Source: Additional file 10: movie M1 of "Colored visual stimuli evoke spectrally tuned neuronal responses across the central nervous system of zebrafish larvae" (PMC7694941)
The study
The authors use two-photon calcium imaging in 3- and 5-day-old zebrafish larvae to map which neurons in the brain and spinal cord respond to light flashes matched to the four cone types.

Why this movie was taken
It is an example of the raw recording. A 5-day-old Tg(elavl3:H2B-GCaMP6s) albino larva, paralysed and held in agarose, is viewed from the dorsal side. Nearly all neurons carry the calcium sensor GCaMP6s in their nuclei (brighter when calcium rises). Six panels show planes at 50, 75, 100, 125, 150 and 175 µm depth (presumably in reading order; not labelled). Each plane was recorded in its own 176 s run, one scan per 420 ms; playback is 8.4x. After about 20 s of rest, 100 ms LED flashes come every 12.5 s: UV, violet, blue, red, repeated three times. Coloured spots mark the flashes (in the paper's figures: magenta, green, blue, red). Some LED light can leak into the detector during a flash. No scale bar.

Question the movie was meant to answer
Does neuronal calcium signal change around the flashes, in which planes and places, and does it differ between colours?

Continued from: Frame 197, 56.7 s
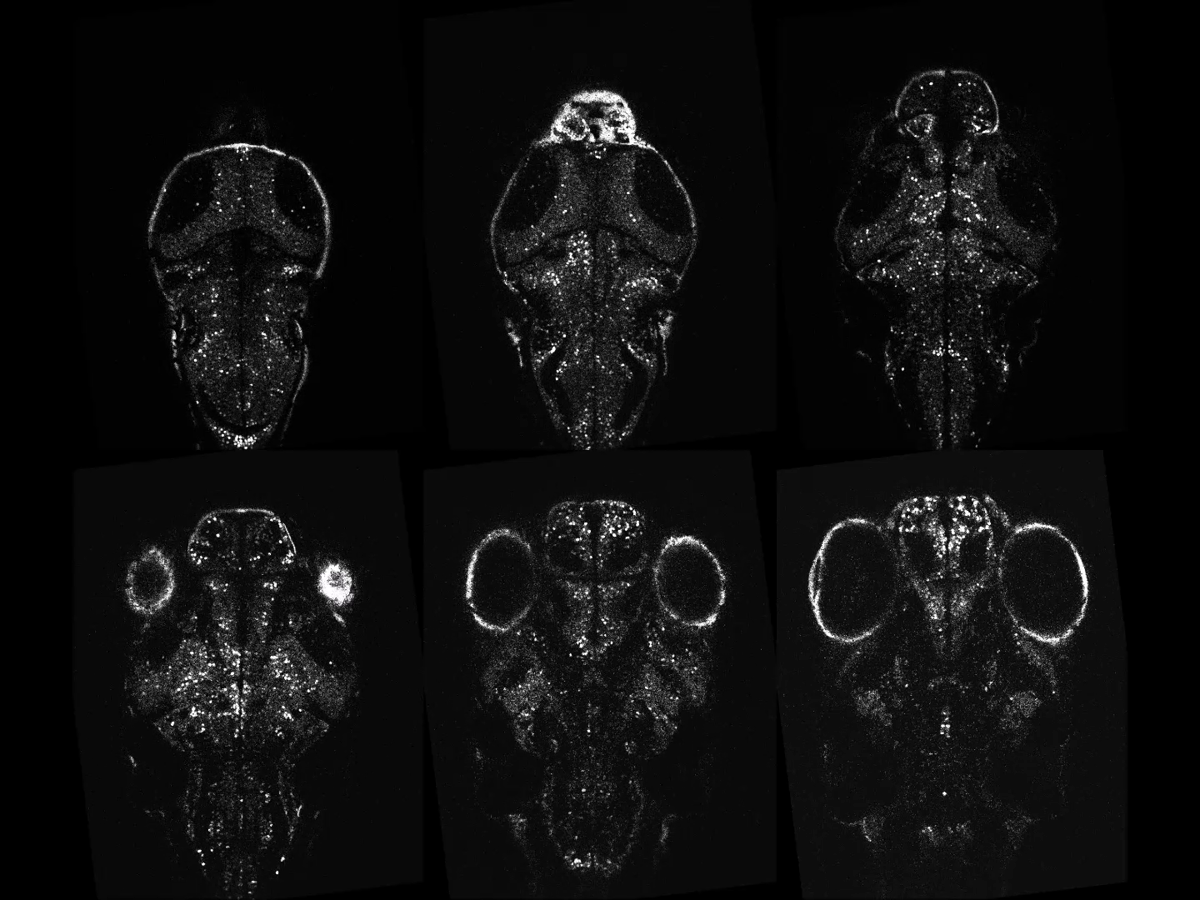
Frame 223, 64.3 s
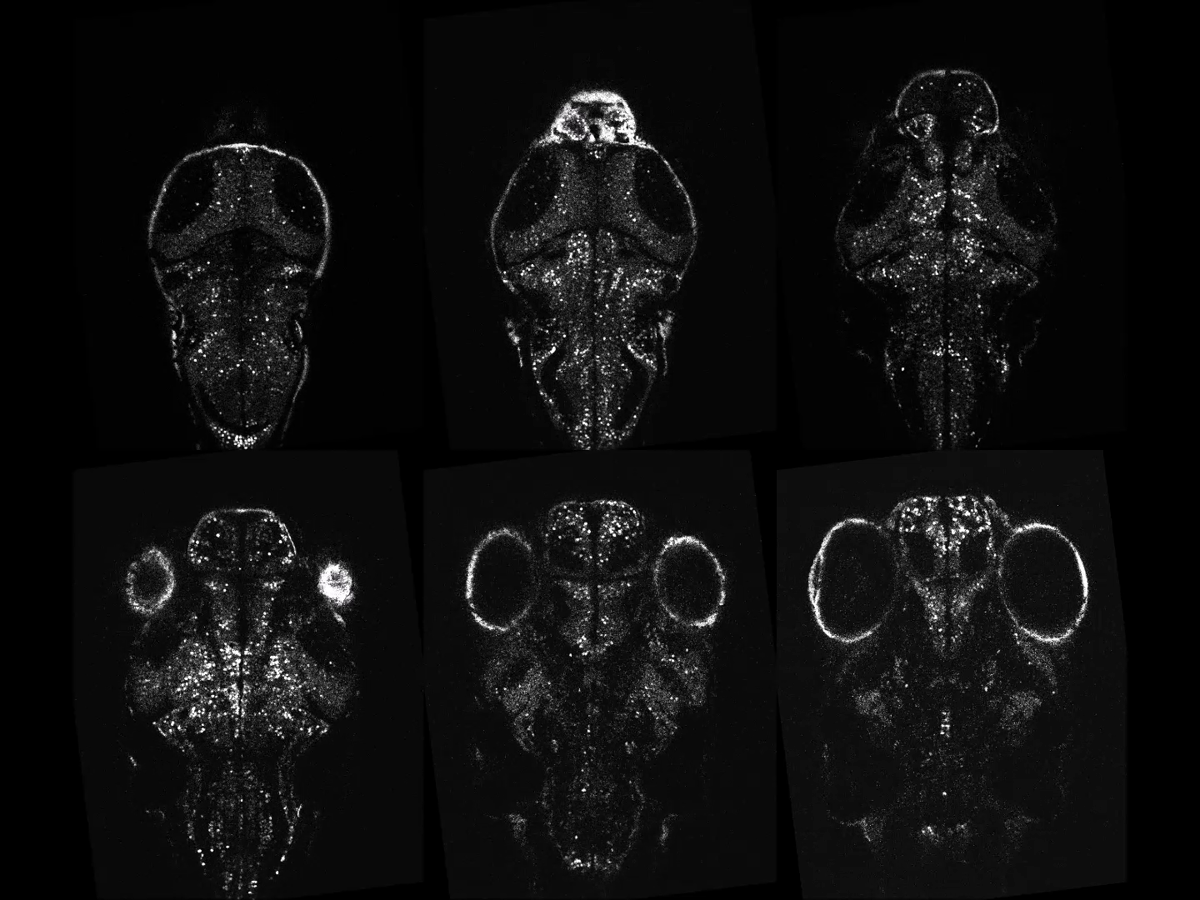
A red flash at 59 s recruits visual areas and, with them, a broad hindbrain and cerebellar bout. Tectal nuclei rise 6–10% in the planes from 75 to 125 µm, and pretectal clusters at 125 µm about 14%. At 75 µm, hindbrain rows on the right jump by about 15% within a single view of the flash and then keep building, to well over half above baseline by 64 s. Caudal hindbrain nuclei step up at the same moment. At 125 µm, medial nuclei from midbrain to anterior hindbrain and the cerebellum on both sides brighten more gradually, over 3–5 s.

The step at the flash suggests light triggered the bout; the slow growth suggests recurrent activity or a fictive motor command carried it on. Not everything follows the light: the right anterior hindbrain column at 75 µm begins a short rise near 57.3 s, before red. The left column stays active throughout. Blue produced a similar two-sided burst at 75 µm, so the bout need not be specific to red. Forebrain and eye-rim signals barely change.

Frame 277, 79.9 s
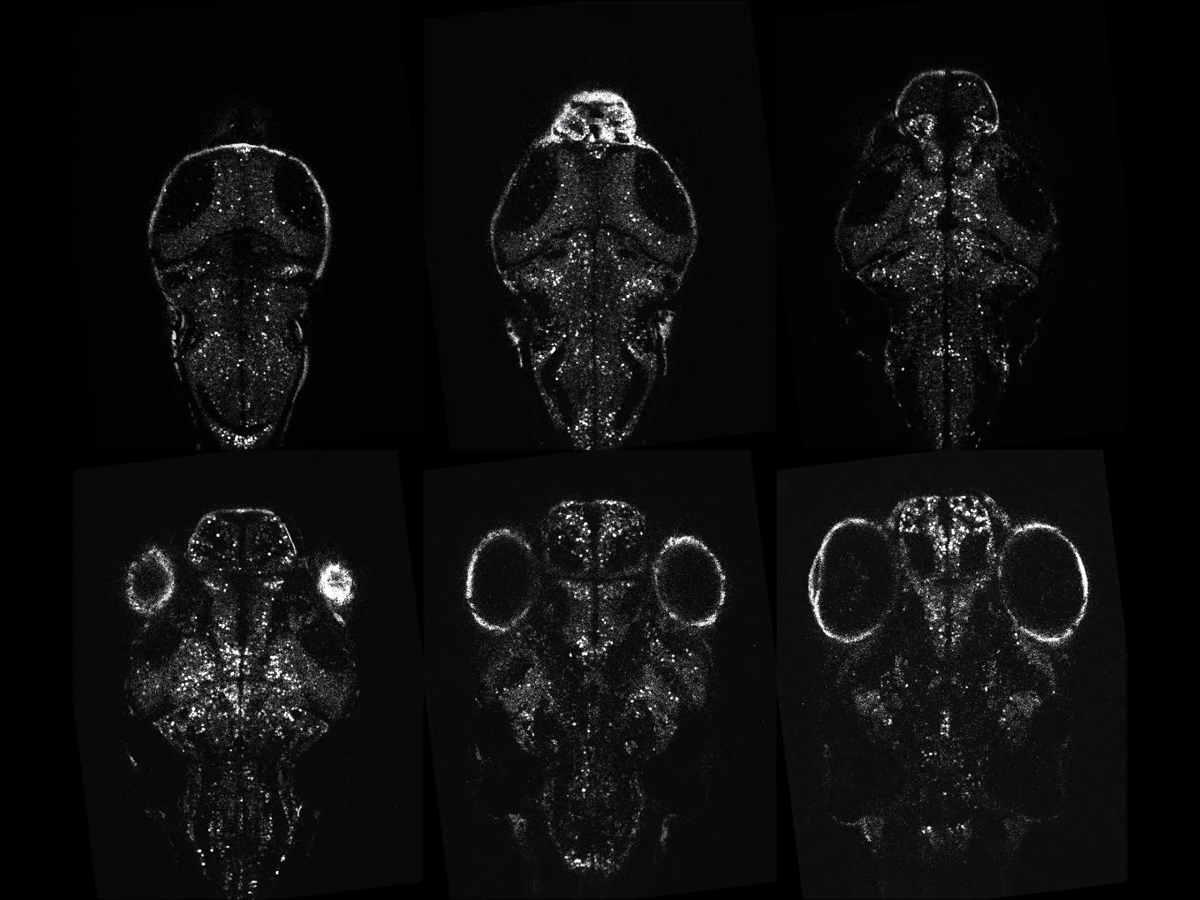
The hindbrain bout winds down, and the second UV flash again drives the visual pathway without restarting it. At 75 µm the right-hand rows peak near 66 s and fall before the flash of 71.7 s, so UV did not end them; the left anterior hindbrain column also declines slowly. After UV, the tectum rises about 7% at 75 µm and 13% at 100 µm, thalamic and pretectal nuclei 11–14%, and the left habenula about 11%, while the right habenula stays flat. These match the first UV trial in place, size and duration. At 50 µm, caudal hindbrain nuclei brighten about 16%.

At 175 µm the one-sided ventral group switches on again, to about twice baseline near 76 s, weaker than before and already fading by 79.9 s. It has now followed UV twice by a few seconds, which makes a delayed UV influence more credible. However, a smaller rise near 6 s came without any flash, and other ventral nuclei, slightly farther forward and stronger across the midline, had already peaked near 70 s, so a spontaneous rhythm remains possible.

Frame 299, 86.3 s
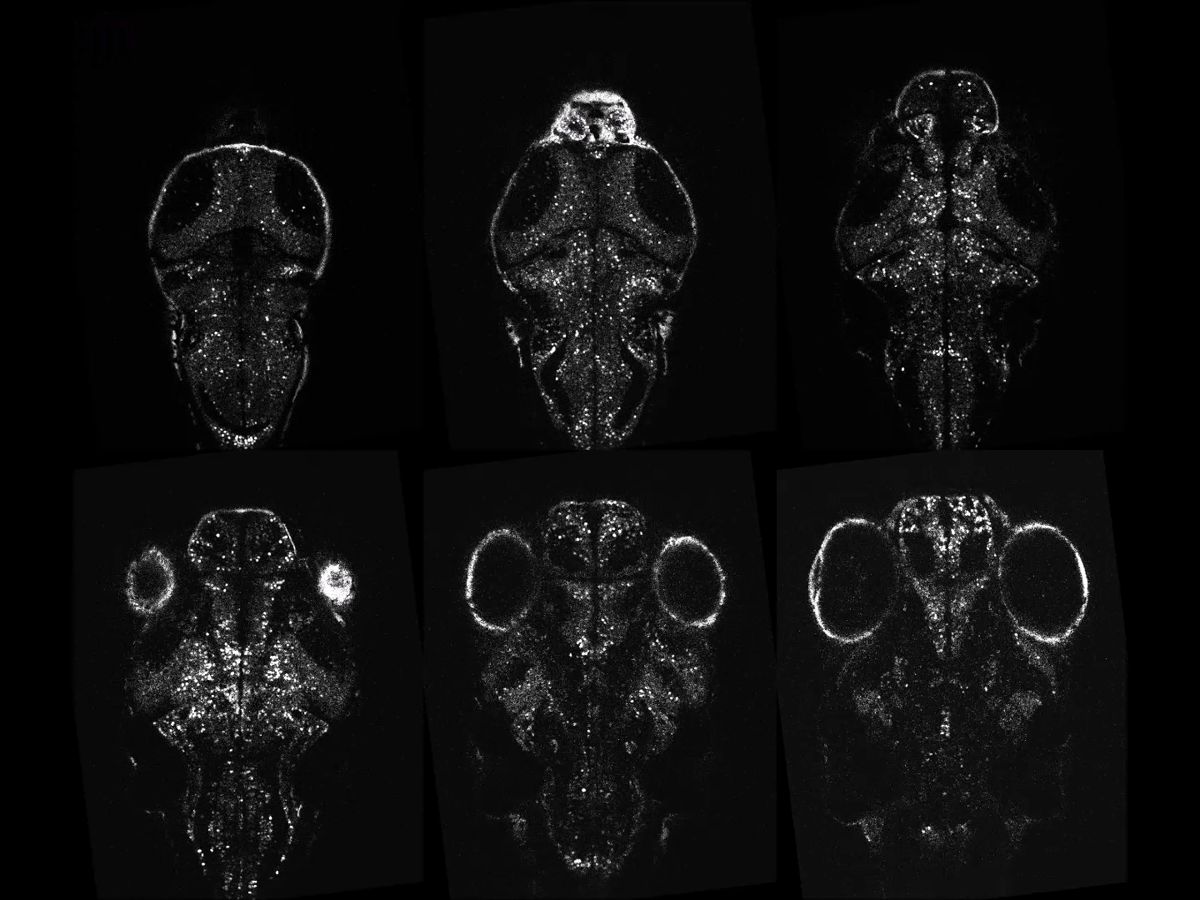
A violet flash at 84.4 s wakes the quieter side of the anterior hindbrain within a second. At 75 µm the right column, near baseline until then, gains about a quarter by 85.1 s and about a third by 86.3 s, while the left column is not yet falling. Pretectal clusters at 125 µm rise about 14%, medial midbrain nuclei and the cerebellum on both sides brighten, and hindbrain nuclei at 100 µm gain more than a tenth. Lateral cerebellar nuclei at 75 µm brighten on both sides.

The tectum, by contrast, rises only 3–5%, again less than after UV or red. Violet therefore reaches pretectum and premotor areas despite a modest tectal response, or finds the hindbrain ready to respond. The second reading fits known behaviour: a brief flash reinforces the side that is active or about to become active after a rest [PMC5608914], and the right side had been quiet for a long time. Forebrain nuclei and eye rims hold steady.

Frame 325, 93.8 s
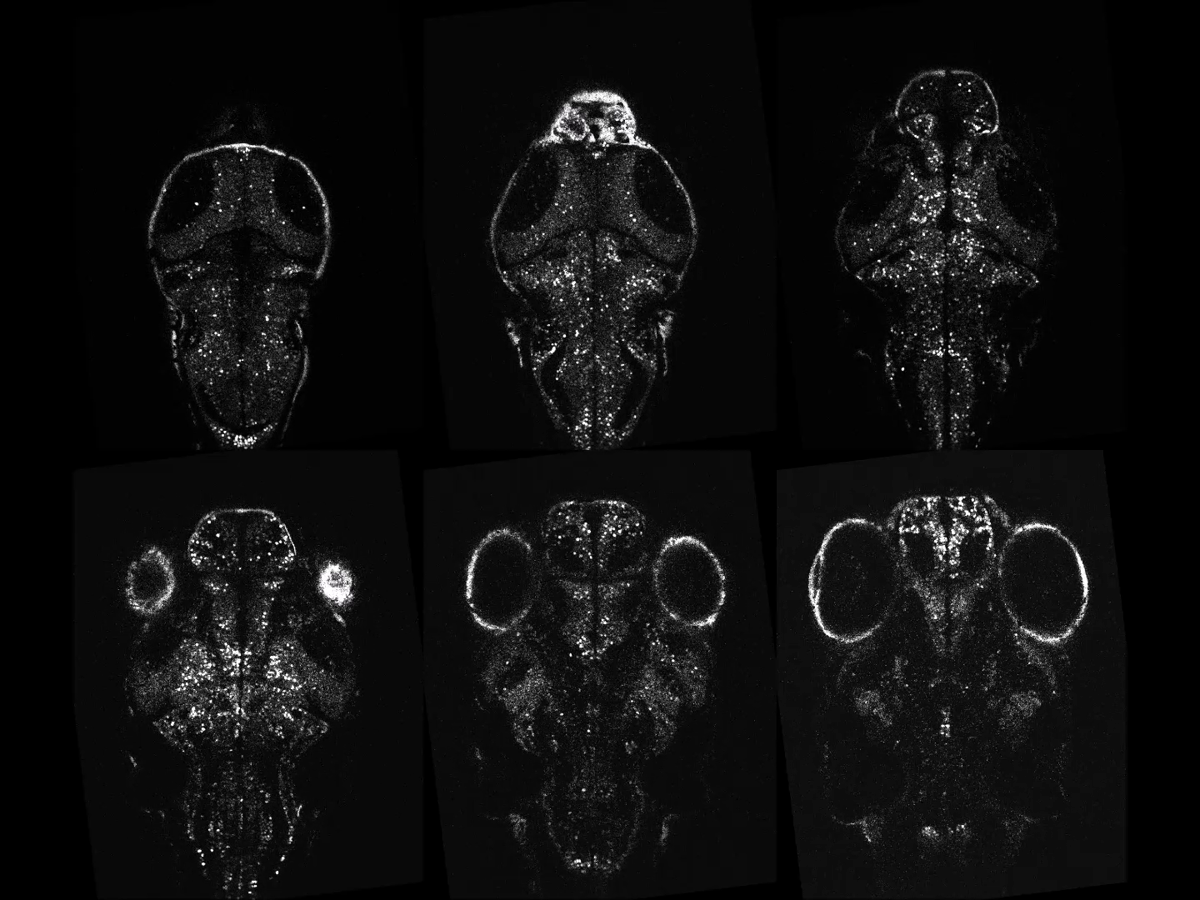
The anterior hindbrain completes a switch of sides in the seconds after violet. At 75 µm the right column climbs to about 1.6 times baseline near 91 s while the left column falls to near rest by 93.8 s. Hindbrain rows on the left brighten strongly, peaking near 92 s, so the crossed relation between the active column and more lateral cells has reversed with the switch. The exchange fits two self-exciting populations that inhibit each other, with the flash perhaps setting its moment.

Other regions go their own way. At 125 µm, medial nuclei and the cerebellum lose the signal they gained at the flash, but many forebrain nuclei brighten together by more than a tenth. At 100 µm, hindbrain nuclei dip near 90 s and then brighten further toward 94 s, long after a 100 ms flash, so this second rise is probably internal. Pretectal and tectal signals have returned to rest. The next flash, blue, is due near 97 s.

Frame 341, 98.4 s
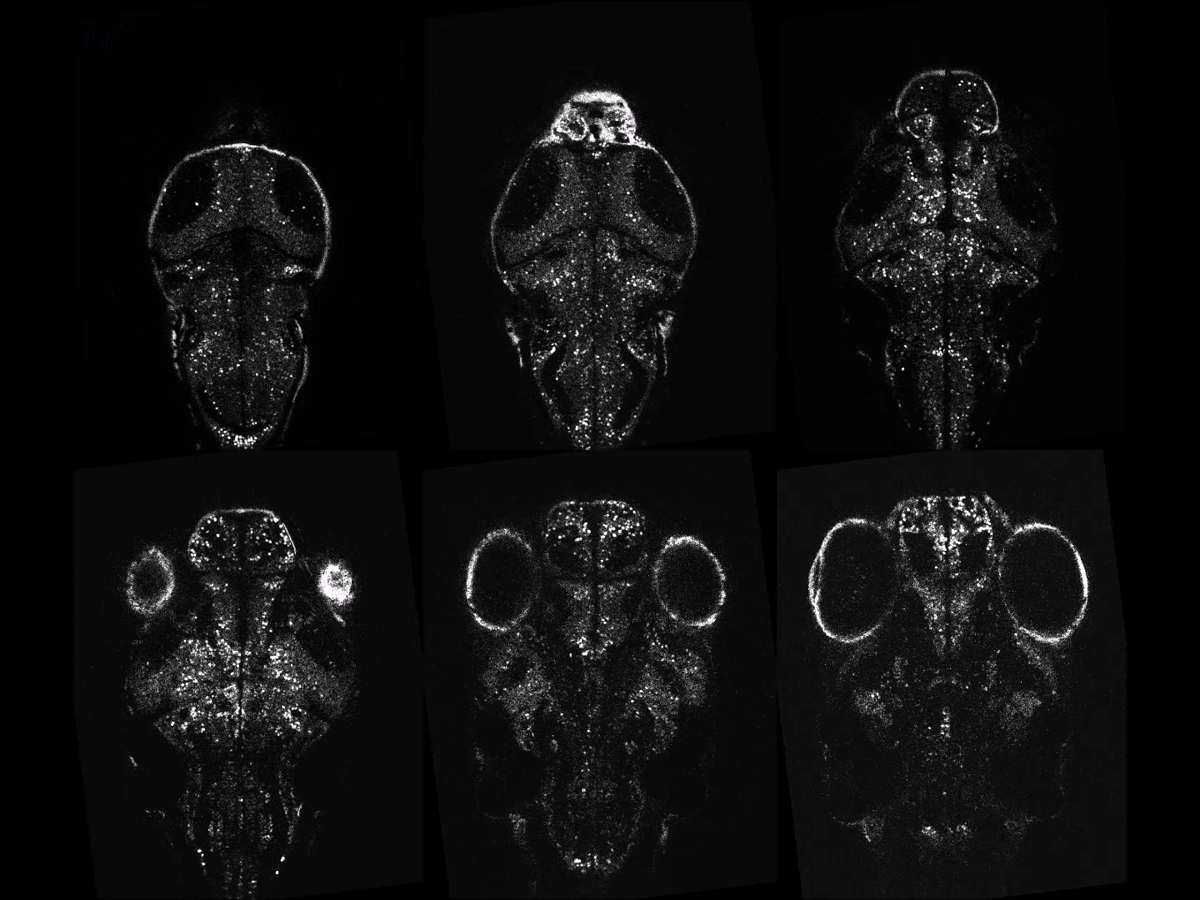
The visual pathway answers the second blue flash at 97 s, while the hindbrain burst seen near 46 s does not return. By 98.4 s, only 1.4 s after the flash, thalamic and pretectal nuclei have gained about 10–13%, lateral tectal nuclei at 100 µm 6–7%, and tectum and left habenula at 75 µm about 5%. The same cell regions responded to the earlier flashes, so the retinal input is reliable.

At 75 µm the right anterior hindbrain column and the left-hand rows lose GCaMP6s signal across the flash, with no two-sided jump. Blue therefore does not force the hindbrain bout; at 46.6 s it may have met a circuit ready to fire, or a fictive motor command may have followed by chance. Cerebellar nuclei at 50 µm brighten modestly. At 125 µm, forebrain nuclei reach their highest signal around the flash, but their rise had begun before it, so blue did not start it.

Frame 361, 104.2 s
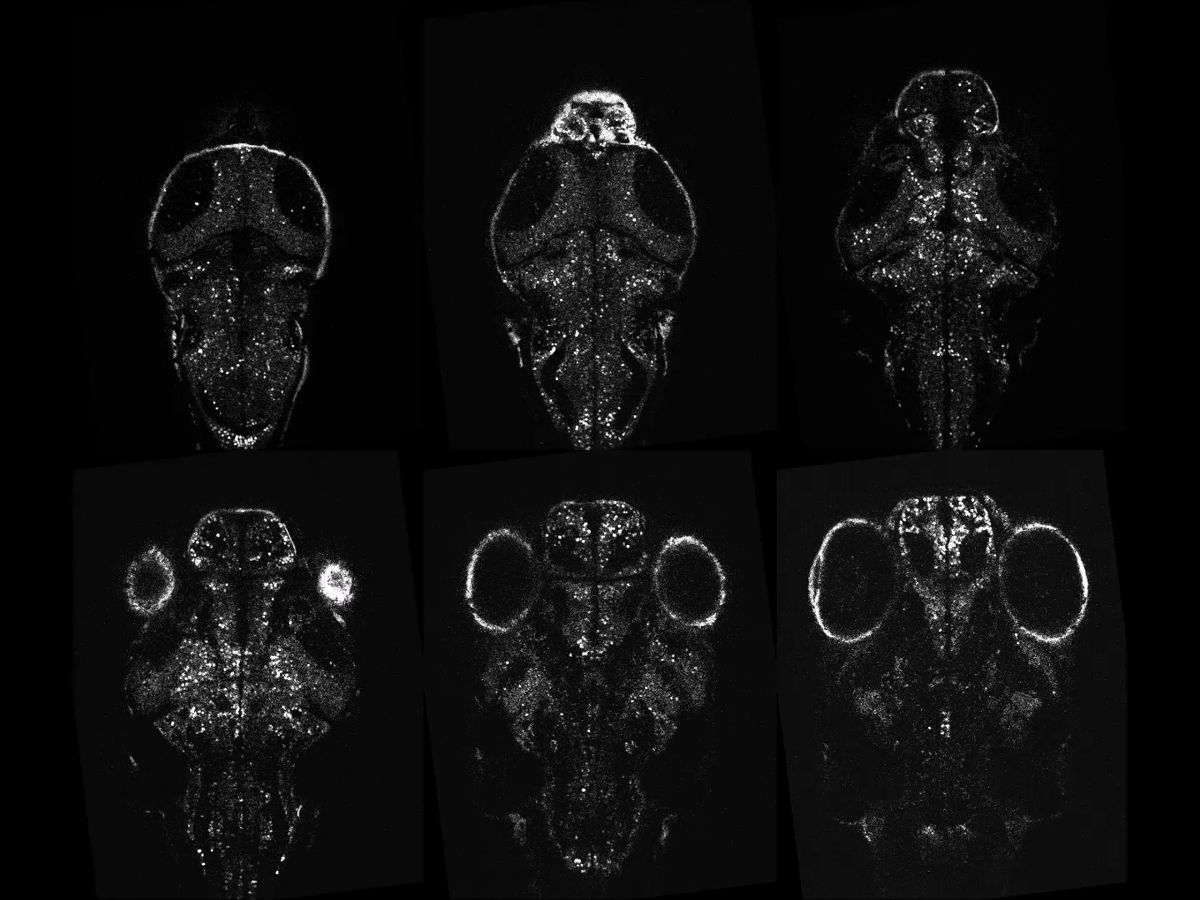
The blue response fades from the visual pathway on the slow time course of nuclear calcium. Pretectal clusters at 125 µm, thalamic nuclei at 100 µm, and the tectum and left habenula at 75 µm all lose most of what they gained at the flash by 104.2 s, about 7 s later. A rise within a second or two and a decline over several seconds match the earlier responses, which supports a brief synaptic drive followed by calcium clearance.

No late hindbrain burst appears, so slow indicator kinetics cannot explain its absence. At 100 µm, hindbrain nuclei that had been bright since about 94 s dim by roughly a tenth, and forebrain nuclei at 125 µm also fall from their peak; both had risen before blue and are ending bouts of their own. The right anterior hindbrain column at 75 µm keeps most of its signal, so that one-sided state outlasts the flash. No flash is due until red, near 109 s.

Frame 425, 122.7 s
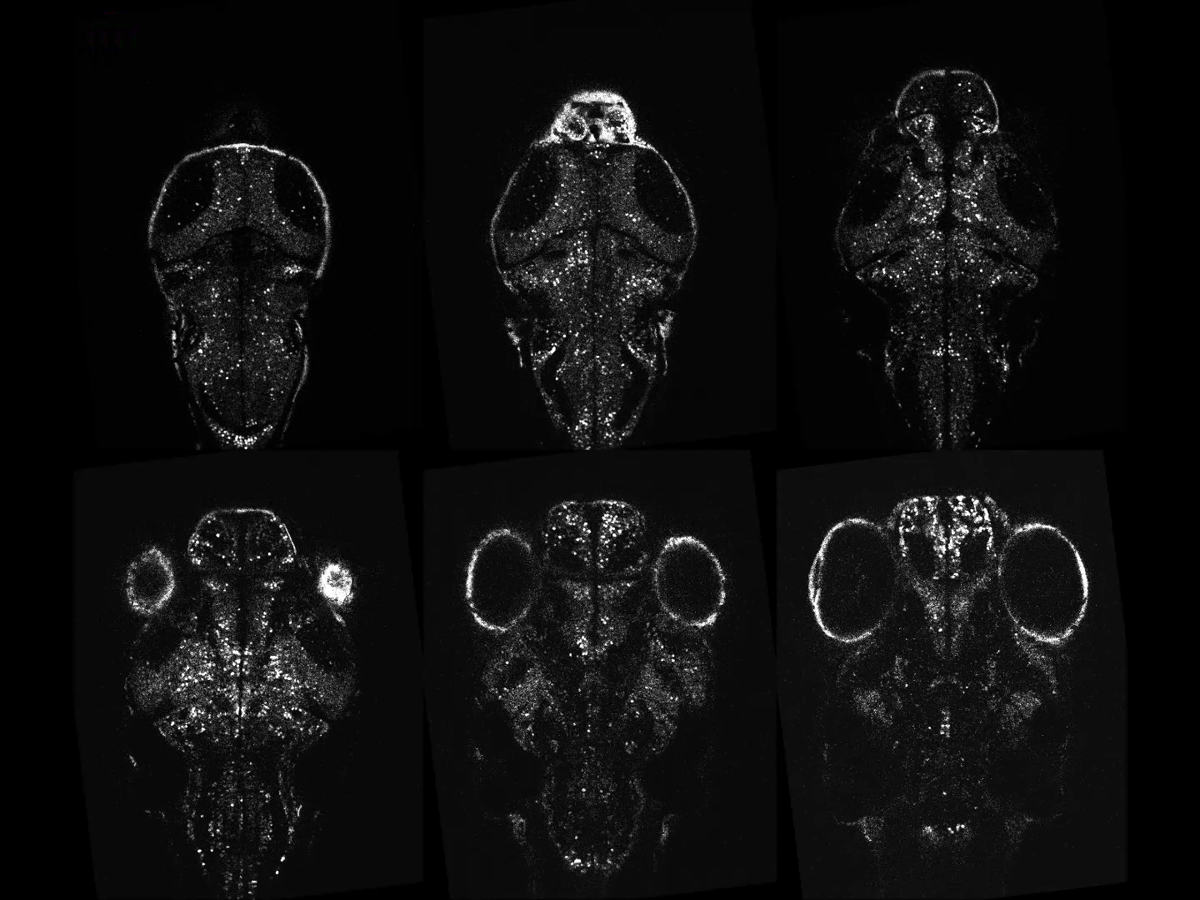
The anterior hindbrain switches sides again, starting about 2 s after the second red flash at 109.3 s. At 75 µm the left column, near baseline before, climbs from about 111 s to roughly 1.5 times baseline by 117–122 s, while the right column falls to rest over the same period. Both sides look moderately bright near 113 s because they cross there, so this is a handover rather than a shared bilateral state. Hindbrain rows on the right brighten as the left column takes over.

The visual pathway responds first: the tectum rises 6–8% from 75 to 125 µm, pretectal clusters at 125 µm about 11% and the left habenula about 7%, close to the first red trial. Red input could have nudged the switch, but the previous one began with violet and another came before any flash, so no single colour is needed. Medial nuclei at 125 µm began rising a few seconds before red. A UV flash at 122.1 s has just begun to raise the tectum as the interval ends.

